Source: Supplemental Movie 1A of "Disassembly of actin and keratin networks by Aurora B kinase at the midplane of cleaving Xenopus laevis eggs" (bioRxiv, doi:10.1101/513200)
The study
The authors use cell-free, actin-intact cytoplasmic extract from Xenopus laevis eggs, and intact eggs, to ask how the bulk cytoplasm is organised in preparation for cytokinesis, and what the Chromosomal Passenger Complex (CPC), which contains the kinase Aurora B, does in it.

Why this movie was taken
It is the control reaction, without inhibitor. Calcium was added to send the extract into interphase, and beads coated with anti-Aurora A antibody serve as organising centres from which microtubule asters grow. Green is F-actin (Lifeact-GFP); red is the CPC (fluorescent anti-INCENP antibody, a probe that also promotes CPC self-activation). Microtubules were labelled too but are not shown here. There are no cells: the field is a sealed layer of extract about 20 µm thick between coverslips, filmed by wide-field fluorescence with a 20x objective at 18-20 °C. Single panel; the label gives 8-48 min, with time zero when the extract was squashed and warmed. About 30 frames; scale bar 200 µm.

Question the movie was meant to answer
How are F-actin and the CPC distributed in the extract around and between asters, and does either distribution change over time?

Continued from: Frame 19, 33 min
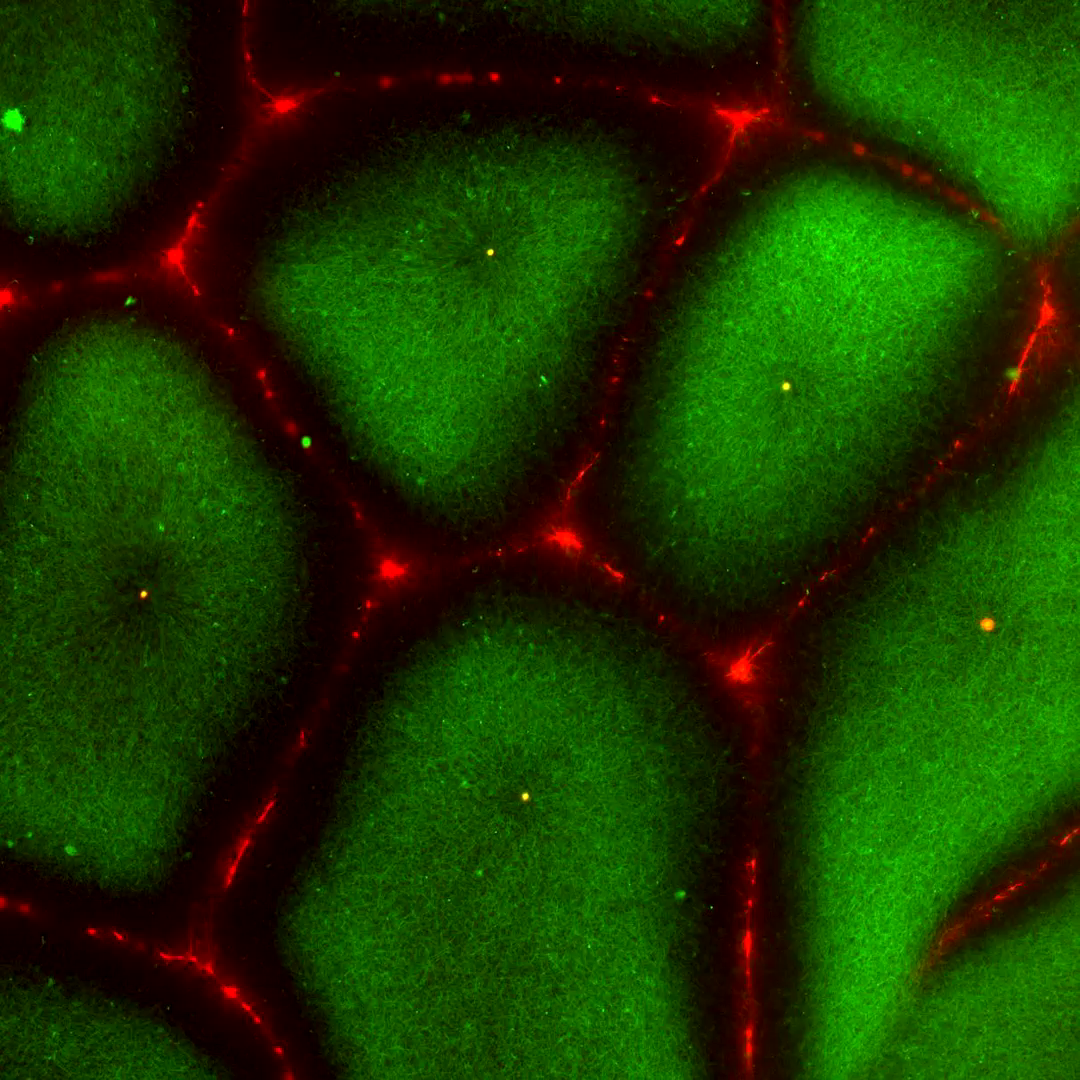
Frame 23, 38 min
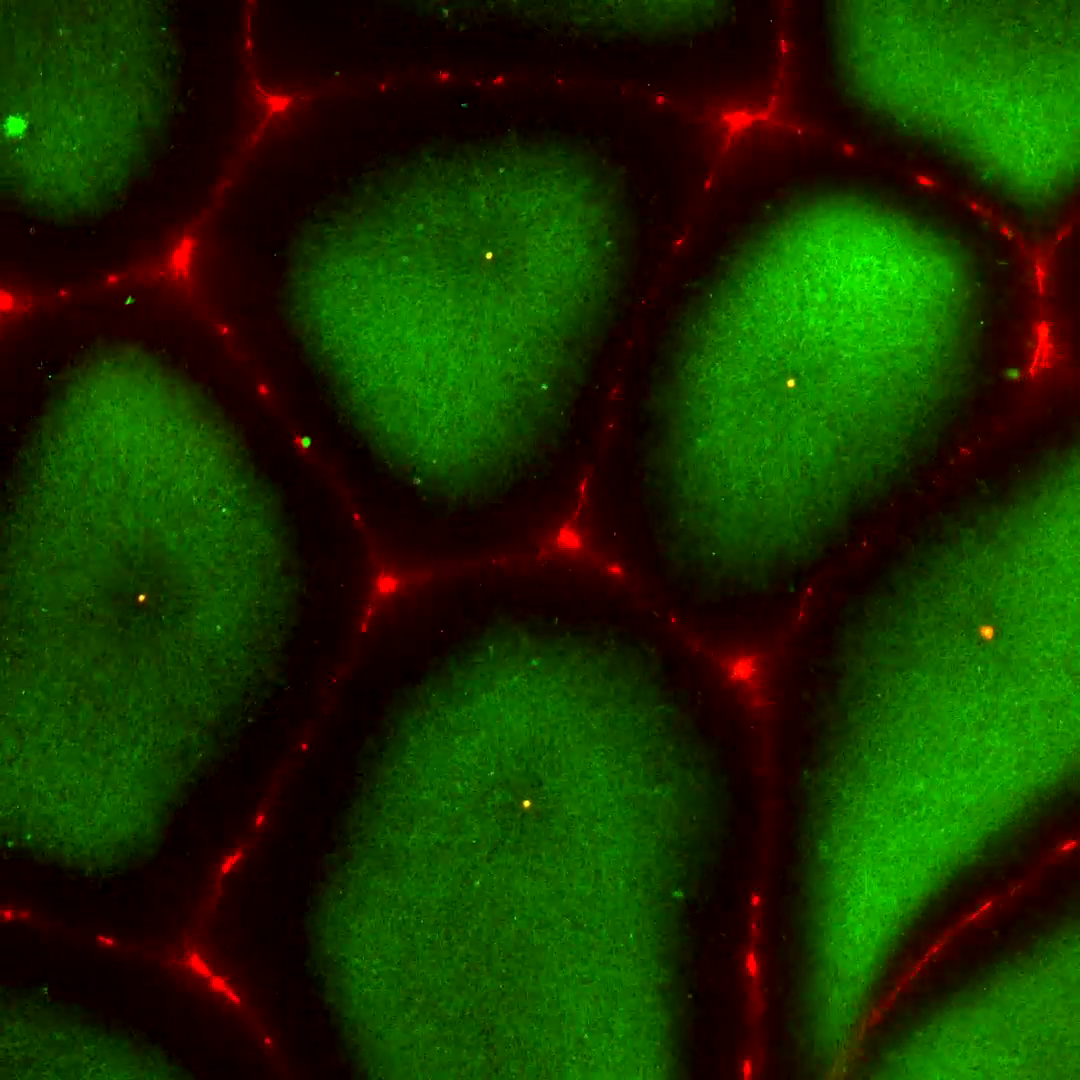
The remaining F-actin is now contracting within islands that the CPC network has almost fully separated. The upper and central islands lose about 10 µm on average and roughly 20 µm from some sides, and the central one rounds off its corners, while the beads move only about 3-6 µm. Inward pulling that is now balanced around each aster would explain this. The upper island's area falls by about 16% while the actin near its bead brightens by about 10% and its total falls by about 9%. If display scaling is constant, contraction accounts for much of the shrinkage, with some edge disassembly or bleaching as well.

The last actin-rich contact at the central aster's outer corner clears by about 36 min as CPC lines join there. Beyond the right aster, the CPC line reaches the edge of view by about 36-37 min, at 20 µm/min or more, and overlies actin at its tip; the actin gap opens behind it.

Along the older central-right boundary, CPC becomes sparse, and whiskers at its inner junction shorten into a compact focus, probably through bundle coalescence with some CPC loss. The gap there still widens, so maintaining it does not appear to require a dense, continuous CPC line.

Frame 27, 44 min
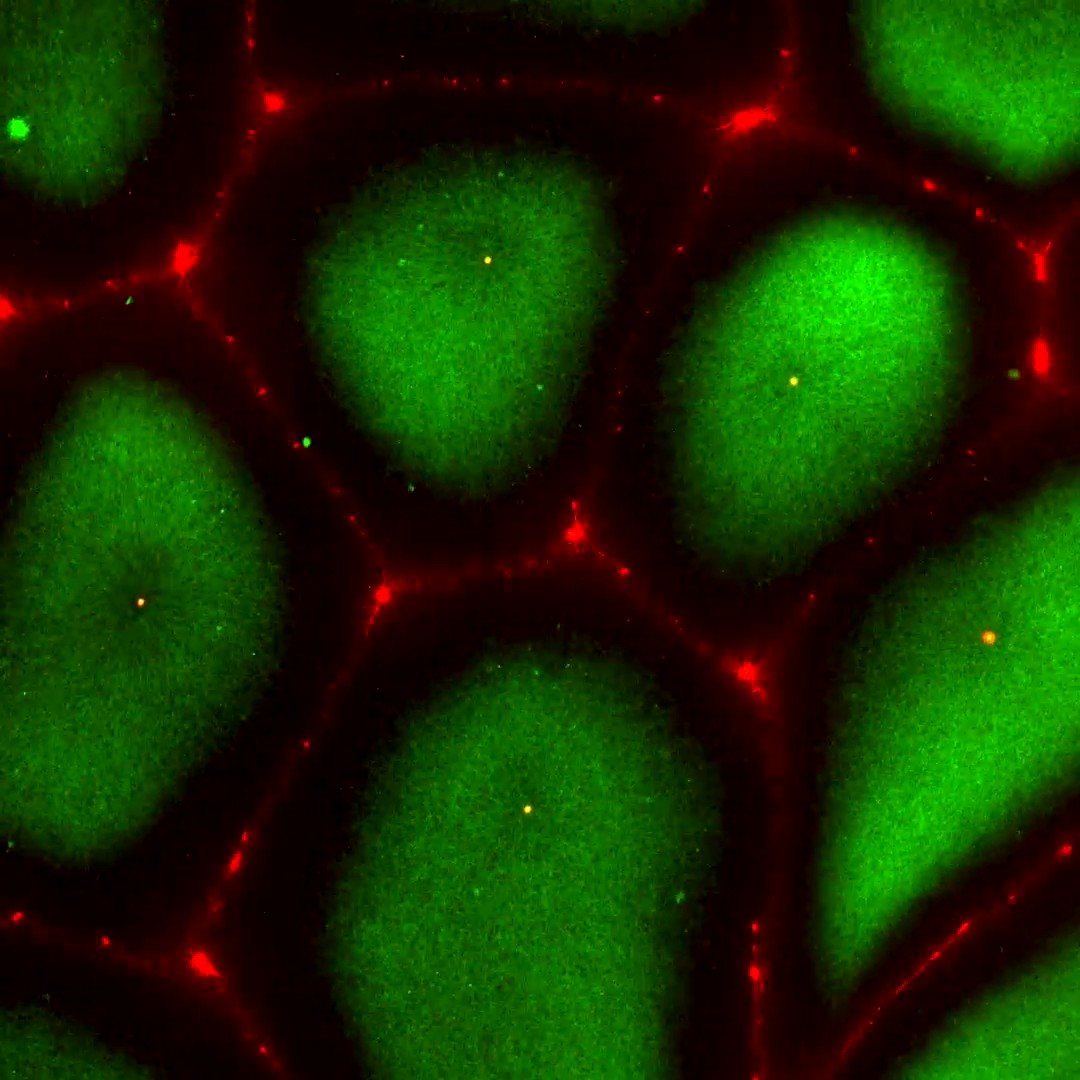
The nearly closed CPC network is now consolidating, and each F-actin island is still shrinking towards its aster, at a similar or slightly slower pace than before. Island edges withdraw roughly 8-11 µm on average, up to about 20 µm in places, while beads shift only about 3-5 µm and glass-bound particles stay fixed. That again fits balanced actomyosin contraction, with edge disassembly possibly contributing.

The right aster's tapering island loses its last visible actin contact with the neighbouring island at about 40-42 min, several minutes after the youngest CPC line had reached the edge of view there. Its tip then sits some 40-50 µm further back. This wedge lay between two CPC boundaries, so it may have received an actin-loss signal from both sides; tension released when the contact thinned could also have pulled it back.

At the central aster's outer corner, whiskered CPC clusters condense into two compact bars, and other junction foci round up, probably through continued bundle coalescence. CPC between foci becomes sparser, notably along central-right, yet no actin refills the gaps, so cleared zones outlast dense CPC lines.

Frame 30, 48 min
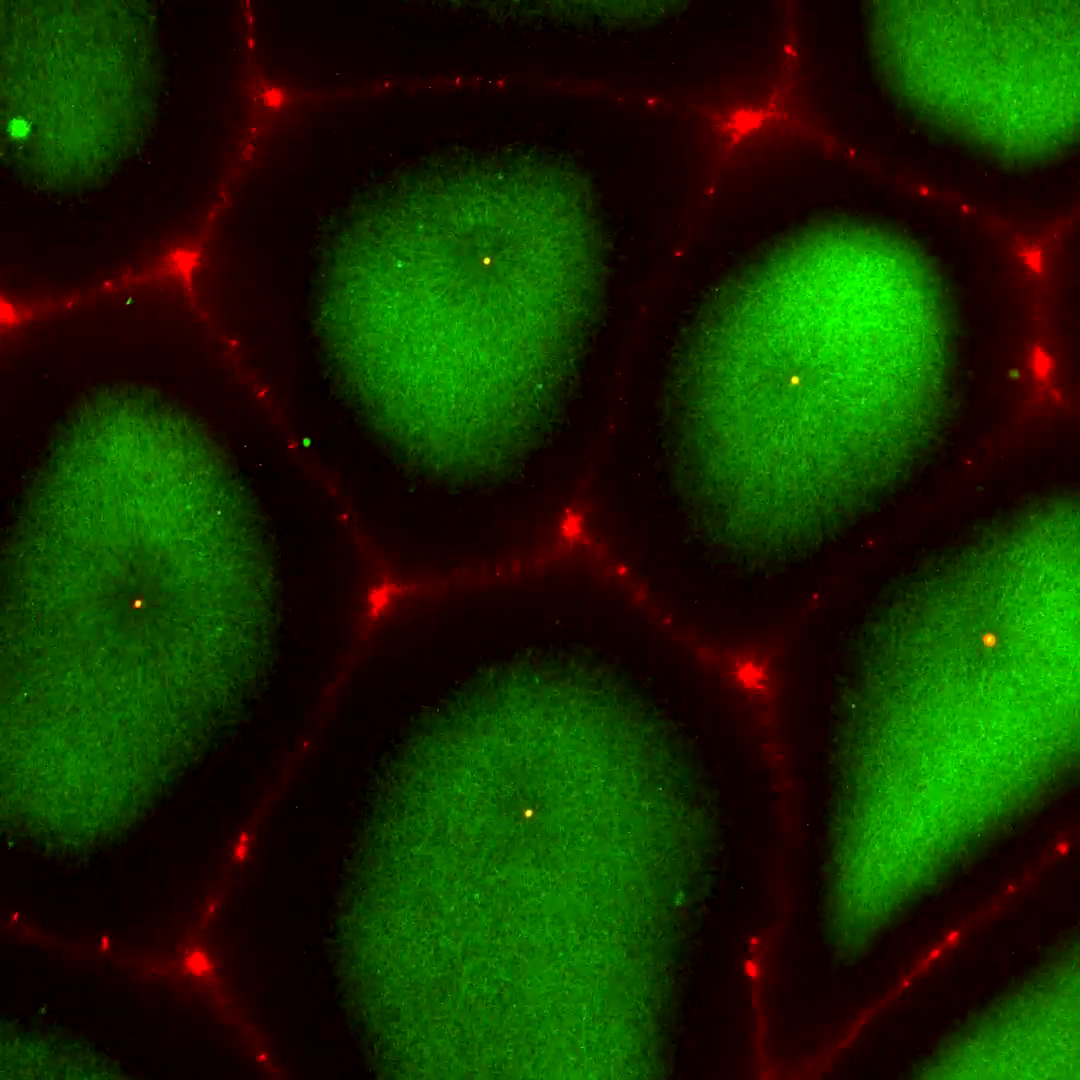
The CPC network has settled into a stable partition, and the F-actin islands keep contracting slowly inside it. Island edges retreat another 3-8 µm on average, while beads move only about 1-3 µm and glass-bound particles stay fixed. The right island's tapered tip withdraws faster, by roughly 25-30 µm, so its edge is still being pulled or disassembled well after its last contact broke. The densest actin in the central island lies well off the bead, so contraction probably acts throughout the actin network and is not focused strictly on the aster centre.

At the central aster's outer corner and at several junctions, CPC bars and whiskers condense into compact, spiky foci. Fine CPC striations still cross the upper-lower part of the network, suggesting that some antiparallel bundles persist. CPC remains sparse along central-right, yet no actin returns.

Over the movie, faint CPC preceded actin loss, by about a minute at the first boundary and by up to about 10 min at the latest ones. The later strengthening of CPC and clear actin loss arrived within about 1-3 min of each other. This control alone cannot show that Aurora B activity causes that loss.

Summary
Undiluted egg cytoplasm with no membranes partitions itself into F-actin-rich islands, each organised by an aster. At 8 min F-actin fills the extract as a mesh combed radially around the beads, probably by microtubules. By 11 min faint CPC streaks mark several boundaries, clearest at the midpoint between the closest asters, where antiparallel microtubules should overlap. From 12 to 16 min the first CPC lines strengthen and join, F-actin thins beside them from about 12-14 min, and faint CPC already sketches much of the rest of the network. Between 16 and 37 min, strong CPC advances along these faint boundaries at about 15-25 µm/min, and actin clears with it. Microtubule fronts have met there by about 16-18 min (Movie 1B, same field), so this is probably spreading CPC amplification and not asters newly meeting. The closest bead pair, about 175 µm apart at 8 min, is about 275 µm apart at 48 min, while many particles stay put. With the shrinking, rounding islands, this suggests actomyosin contraction, perhaps with local disassembly and dynein pulling. By 48 min actin sits in separate islands, and CPC has condensed into foci.

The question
Both distributions change, and the movie answers this clearly at the scale it resolves. CPC goes from displayed only at beads (8 min, with weak signal cut off) to faint streaks between asters (11 min), then a strong network (27 min) that later condenses at junctions (38 and 48 min). F-actin goes from a continuous mesh with radial order around beads (8 and 11 min) to loss along CPC boundaries (27 min), then isolated islands (38 and 48 min), with gaps of roughly 120-165 µm. Faint CPC precedes actin loss at each boundary where the order could be followed; strong CPC and clear loss nearly coincide. This movie alone leaves causation open, but the parallel barasertib reaction (Movie 2A) shows neither CPC lines nor cleared boundaries, so Aurora B activity is needed for the pattern. Disassembly versus contraction remains open. Display changes limit intensity comparisons.

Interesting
1. Cleared zones outlast dense CPC lines: along central-right, CPC becomes sparse by 38-48 min, yet no actin returns. Sparse CPC may suffice, or contraction may be irreversible. Confident in the observation, not the cause. Test: inhibit Aurora B after clearing, with and without myosin inhibition, and look for refilling.

2. Beads separate unequally. From 11 to 48 min, central-lower spacing rises from about 275 to 430 µm, whereas upper-central, with a later strong boundary, stays near 280 µm. The first boundaries may bias pulling while actin is still connected elsewhere. In similar extract, dynein and actomyosin each contribute to separation [PMC7759381]. Moderately confident; early flow and bead positions also matter. Test: vary bead spacing, track actin speckles, and inhibit myosin or dynein.

3. Actin beside the beads goes from brighter than its surroundings (11 min) to dimmer (22-27 min) at all five, most strongly at the left bead. Dark halos also form around beads in barasertib, so this loss does not need the CPC boundaries; transport or local disassembly could cause it. In the central island the densest actin lies off the bead, so contraction may follow the gel's shape rather than the aster centre. Moderate confidence in the halos, low in the off-centre density, given uneven illumination. Test: flat-field-corrected confocal imaging of actin, myosin and microtubules.

